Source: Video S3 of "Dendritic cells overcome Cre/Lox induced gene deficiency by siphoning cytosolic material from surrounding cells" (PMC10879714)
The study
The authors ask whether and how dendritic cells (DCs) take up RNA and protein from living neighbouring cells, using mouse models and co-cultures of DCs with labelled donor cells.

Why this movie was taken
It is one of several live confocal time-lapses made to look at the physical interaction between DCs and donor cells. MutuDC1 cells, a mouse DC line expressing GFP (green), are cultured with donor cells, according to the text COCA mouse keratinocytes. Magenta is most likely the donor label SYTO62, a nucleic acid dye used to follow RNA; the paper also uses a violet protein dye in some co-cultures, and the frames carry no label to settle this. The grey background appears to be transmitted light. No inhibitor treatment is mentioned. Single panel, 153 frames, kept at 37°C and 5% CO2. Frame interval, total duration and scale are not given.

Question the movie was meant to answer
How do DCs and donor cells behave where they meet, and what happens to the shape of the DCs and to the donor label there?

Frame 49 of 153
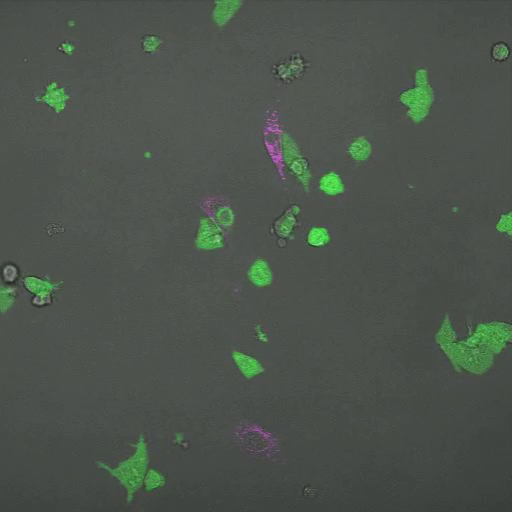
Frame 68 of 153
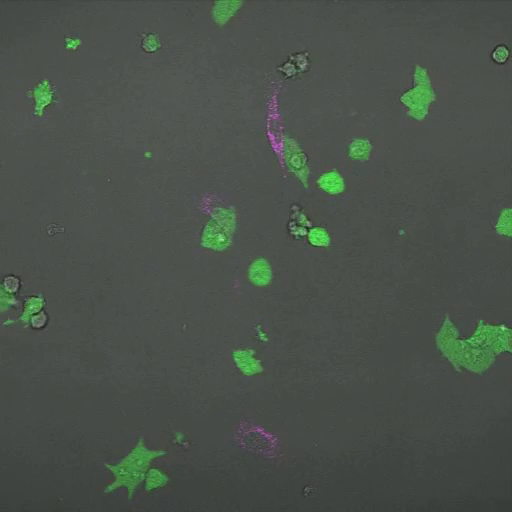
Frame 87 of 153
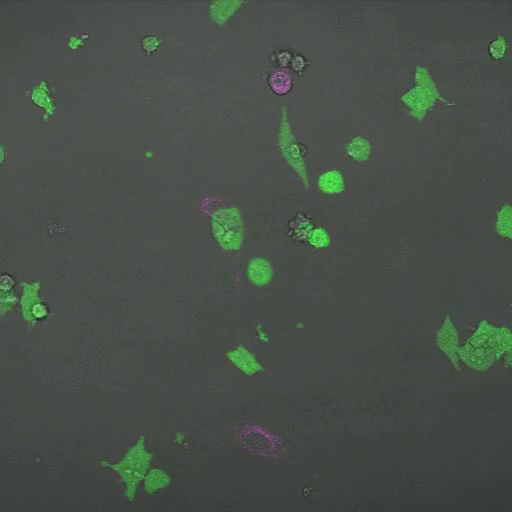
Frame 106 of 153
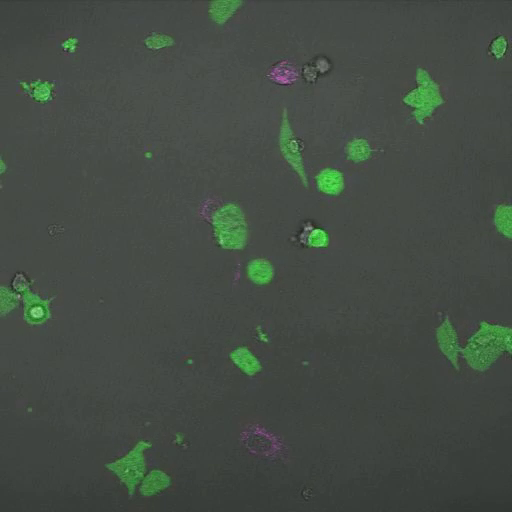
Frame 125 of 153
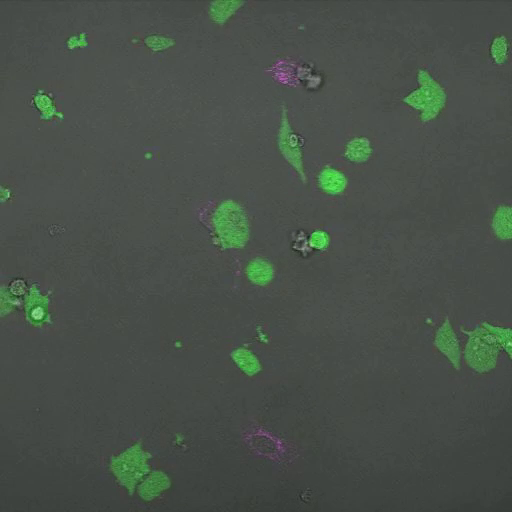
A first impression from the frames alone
The donor lets go of a long DC contact, rounds up within about ten frames, then flattens again without dividing or dying. Seen: the donor is stretched along the DC to frame 74, free by about 76, spherical by about 84, and flattens from about 93 with its label kept and no division. Remains of a broken-up cell reach its other end at about frame 72. Known: rounding usually means mitosis, death or loss of adhesion. Inference: the lack of division or lasting blebbing leaves reversible de-adhesion, possibly triggered by DC traction, by a signal from either contact, by membrane loss at the contact, or spontaneously. One event cannot separate these.

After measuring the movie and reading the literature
A stretched cell snaps free, balls up, respreads
One donor cell, stretched out between a dendritic cell and floating cell remains, let go at its dendritic-cell end, shrank to a ball within about two frames and partly spread again, most likely the ordinary snap-back of a stretched crawling cell, although its trigger was not tested.

What cannot be settled comes first: there is one event in one donor, with no adhesion, actin or DNA marker and no inhibitor, so its cause is untested. One check also went against my earlier timing: the donor's tail left after debris touched its other end, not before.

The shape change is real. Over about 70 frames the donor turns from a triangle into a long spindle. Its far end advances about 47 pixels while its rear lies along the dendritic cell (DC). Label thins from the rear from about frame 70, but a pale tail remains until frames 73-74. Between frames 74 and 76 the body edge on the DC side jumps 36 pixels, while the far end stays put or advances. Circularity rises from 0.53 to 0.84. This is a two-frame, one-ended collapse, not a gradual ten-frame rounding. The cell then spreads to about its frame-74 area, without regaining its spindle and without dividing.

A stretched crawling cell whose tail lets go would do this. Abrupt retraction of narrow rears is described in fibroblasts, and interphase HeLa cells that partly lose their grip round actively and can spread again. Applying this here is inference, and I put it at about 62%.

Two contacts could have been triggers. Debris clearly touches the far end at frame 72, two frames before the jump. The DC touches the end that released, and its tip then moves into the freed track. Counts do not decide: 1 of 6 donors with DC contact rounded, and 0 of 2 without, across this movie and the matched mmc3. No other donor cleanly parted from a DC. One mmc3 donor touched by DCs and debris stayed spindle-shaped, so contact alone was not enough in that donor. The remaining three movies cannot supply a rate.

Division and death are unlikely but open. The dark nuclear centre is measurable only to about frame 78, so it cannot exclude a failed mitosis. Integrated label falls by nearly half and largely returns, and the DC shows no lasting gain; a taller cell leaving the optical section is the simplest reading. Drift and splicing are excluded around the event.

The source paper uses this movie for ring structures, and Fig. S3C closely resembles the other pair. I found this donor nowhere in the text passages, figures or supplement examined. What is left as new is one ordinary-looking release beside a DC; a true contact-triggered response stands at about 12%, below the roughly 24% I give to either contact having mechanically or otherwise set off the release.

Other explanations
1. Debris contact at the far end triggered release: about 14% (raised). For: gap 2 px at f72, tail gone f73-76. Against: bulk label was leaving the tail from about f70; one mmc3 donor touched by debris stayed spindle; donor spread again while still beside debris. One coincidence.
2. DC traction, repulsion or sampling triggered release: about 10%. For: the released end is the DC end; the thin neck overlaps green at f75; DC tip is 5 px further forward at f74, one frame before the jump; green excess of 6-8 units beside the donor nearest the tip at f74-75. Against: the DC advances afterwards; 5 of 6 DC-contacted donors did not round, though none of those cleanly detached.
3. Failed or aborted mitosis: about 6%. Against: one-ended collapse, no division, far more abrupt than gradual rounding. Not excluded: the dim nuclear centre is measurable only to about f78 (inner 24-28, ring 29-32 at f74-78), equal at f80-84, and inverted from f90 (37 against 32); optical height could do this, and there is no DNA stain.
4. Early death or phototoxic stress: about 6%. For: two nearby round cells break up. Against: no sustained blebbing, re-spreading. Later death not excluded.
5. Label or membrane lost to the DC: about 1%. Red and blue in the DC are 7.7-7.8 before (f72-74), 7.0-7.6 just after, 9.0 at f100-120 and 7.3 at f150: no lasting rise, though GFP bleed-through limits sensitivity.
6. Focus or stage artefact: under 1%.

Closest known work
Nearest, PMC10165398 (opened): HeLa interphase cells actively round after partial loss of substrate adhesion, through ROCK/actomyosin and ERM, and can respread. Same: rounding without division, reversible. Differs: Accutase or EDTA as trigger, no DC, no spindle tail release.
PMC10881163 (opened): fibroblasts show abrupt retractions of a narrow trailing edge, often apparently passive on adhesion release, whereas keratinocytes glide persistently. Same: abrupt narrow-rear retraction. Differs: no full rounding.
PMC6589087 (opened): cell-type-specific repulsion with leading-edge retraction after collision. Differs: here the trailing end releases and the leading end stays.
PMC6863396 (search listing only, a check, not opened): membrane tension and rear retraction.
PMC10879714 (source, opened): event not reported in what was read.
LEFT AS NEW: only that 1 such event occurred in a donor parting from a DC. Searches on DC or trogocytosis and donor rounding gave no match in titles and abstracts, which is not proof of absence.

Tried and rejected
Rear withdrawal before debris contact: withdrawn, because a pale tail persists to f73-74. Label loss to the DC: no lasting rise; an earlier colour-difference measure was unusable, and the planned remote-DC control returned no pixels. DC wedge before release: 6-8 units at f74-75 only, too weak to order events. Nuclear outline as proof against mitosis: fails after about f78. First donor box clipped the cell, redone in a check. DC segmentation failed for many frames after f79, replaced by tip thresholds. mmc3 automatic tracks fail where DCs cover donors, so they were checked by eye.

